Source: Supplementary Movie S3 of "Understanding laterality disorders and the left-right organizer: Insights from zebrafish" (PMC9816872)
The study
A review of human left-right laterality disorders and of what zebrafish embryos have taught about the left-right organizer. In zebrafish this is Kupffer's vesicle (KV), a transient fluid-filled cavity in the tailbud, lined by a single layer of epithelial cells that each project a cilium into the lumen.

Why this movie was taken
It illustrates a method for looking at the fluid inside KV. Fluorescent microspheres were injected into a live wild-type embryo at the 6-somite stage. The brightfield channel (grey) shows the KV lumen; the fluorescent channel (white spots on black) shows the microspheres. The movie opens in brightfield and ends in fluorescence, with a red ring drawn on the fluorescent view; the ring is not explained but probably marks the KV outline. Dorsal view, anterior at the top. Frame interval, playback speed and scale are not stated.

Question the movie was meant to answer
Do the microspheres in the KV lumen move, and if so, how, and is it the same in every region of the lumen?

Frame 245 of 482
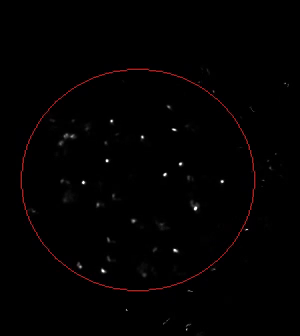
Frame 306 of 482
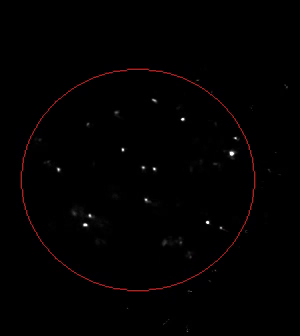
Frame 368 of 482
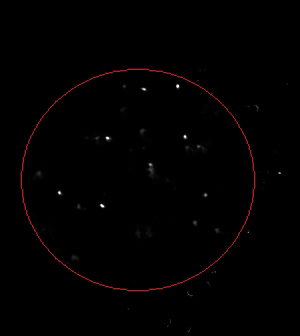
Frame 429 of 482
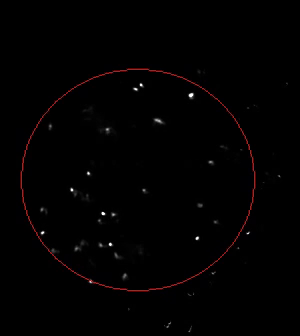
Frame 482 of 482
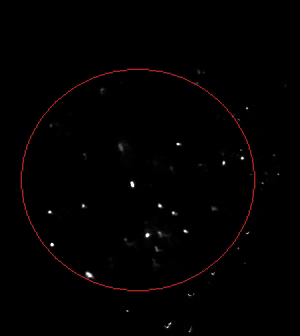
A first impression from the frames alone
The lost anterior advantage coincides with an apparent focus change. Frames: the fixed beads outside the vesicle do not keep constant sharpness. The one beside the right posterior wall and those posterior to the vesicle are bright early in fluorescence and faint around frames 317-372. A different fixed bead, farther right, becomes the sharpest outside bead around frames 330-385. Fewer luminal beads are sharp around frames 330-358. According to the notes, 306-368 is the one interval in which anterior and posterior beads average the same speed. Established: flow in a closed ciliated cavity varies with distance from the roof and floor. Inference: the focal plane or the embryo shifted in depth, and the anterior advantage may be strong at one level and weak at another, so it would be a property of depth as well as region. Small samples are an alternative.

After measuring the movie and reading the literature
Focus slipped; lost front advantage unproven
Partway through one movie of beads swirling in a zebrafish embryo's left-right organizer the picture slips out of focus and partly recovers, and over those frames the beads at the front seem to lose some of their speed lead over those at the back, but the drop is too uncertain to separate from which beads happened to be followed.

The depth explanation cannot be tested here: there is one embryo, one bead movie, no z record and no scale. What follows separates what is seen from what is guessed.

Kupffer's vesicle is a fluid-filled ball whose cilia drive a counterclockwise swirl, known to be faster at the front. The first reader saw stuck beads outside the vesicle change sharpness in frames 306-385, and noted that front and back beads seemed equally fast in 306-368.

The focus change is real in this clip. Of 24 stuck spots, 20 lose more than half their brightness, 11 of those regain some or all of it, and 2 become brighter just when the rest are faint. Recovery and opposite behaviour exclude simple bleaching. It is a slow excursion from about frame 184, deepest near 340. Whether the embryo or the focus moved is unknown.

The front's advantage holds over the whole clip: 2.12 against 1.56 px per unique frame, and 16 of 23 beads followed through both halves were faster in front. Whether it faded in 306-367 is not settled. My main tracking gives 1.22 there (interval 0.94-1.61) against 1.32-1.46 elsewhere, and 1.45 when distance from the centre is matched. The neighbouring window is nearly as defocused, yet its ratio is 1.46. A regression finds no dependence on focus, with a wide interval. No shuffle test survives the choice among five windows, in 0 of 36 analyses. With six beads per half, a false equality somewhere among five intervals is expected about half the time.

Several measurements point the other way. The window is lowest in 17 of 18 tracker settings with all beads, and in 12 of 18 with radius matched. In 6 of 18 the all-bead ratio is 1.05 or less, so the reader's near-equality can be reproduced, mostly with bright or long-lived beads. Of beads seen in both halves, only 1 of 5 was faster in front there, against 14 of 18 in other windows. These analyses share the same few beads, but they led me to lower my confidence in noise and selection to about 0.65 and to give the depth reading about 0.2.

The source paper states the anterior advantage and, in the parts read, says nothing of focus or depth. The nearest paper opened, a 3D model, predicts about 40% faster anterior midplane flow; another already describes higher dorsal anterior speed. What is left is a caution that this movie's plane wanders, and an unproven dip that calibrated z-planes in several embryos could test.

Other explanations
1. The anterior advantage really weakens at the level reached in 306-367. For: all the 'against' items above, especially the same-bead comparison (1 of 5). Against: 1.46 in the neighbouring low-focus window, no interaction, no corrected significance. Probability about 0.2.
2. Real dip in time without a depth cause, from posterior beads moving faster for a while. For: posterior mean is highest in that window (1.78 against 1.44-1.62) while anterior is flat (2.17). Against: same statistical weakness. About 0.1.
3. Selection by defocus alone. For: bright detections fall and radius matching shrinks the dip. Against: slow posterior samples are more common there, not rarer (0.18 against 0.08-0.13), and the radius-matched dip persists in 12 of 18 settings. Included in the best explanation; share unknown.
4. Bleaching or display change as cause of the fading. Against: 11 spots recover, 2 brighten in the trough. Below 0.03.

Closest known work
Nearest: PMC4980428 (opened by passage), a 3D flow model; anterior-dorsal cilia clustering gives about 40% faster anterior flow in the coronal midplane, none without clustering. Same: the whole-clip advantage here is about 36%. Differs: model, midplane values, no bead movie at shifting focus.
PMC10361723 (opened by passage): wild-type flow has 'higher dorsal anterior speed', so a depth component is already described. Differs: native particles, fluid extraction.
PMC5544429 (opened by passage): cilia about 4x denser anteriorly and 2x dorsally; calculated equatorial flow compared with tracked particles.
PMC8047213 (opened by passage): anterior dorsal hotspot; midplane chosen for 2D work.
PMC4519166 (search opening only): dorsal anterior clustering. Sampaio 2014, Wang 2011, Supatto 2008 not opened.
Left as new: only that this clip's focus wanders, and an unproven dip in one window.

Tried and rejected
Splices: differences near 243 and 366 are tiny; regular duplicate frames removed. Bleaching: rejected by recovery and opposite-phase spots. Drift bias: fixed beads shift a few px over the clip against about 2 px per unique frame for flow. Subsets: sharp-only 1.24 in 306-367; pole-only 1.38 there, with its lowest value (1.07) in 368-428. Tracker settings: 18 tried, all reported; short links and long tracks probably lose fast beads (inference). Correction: my first draft said lowest in 18 of 18 and range 0.91-1.26; the outputs show 17 of 18 and 0.91-1.29. Depth in micrometres cannot be calibrated.

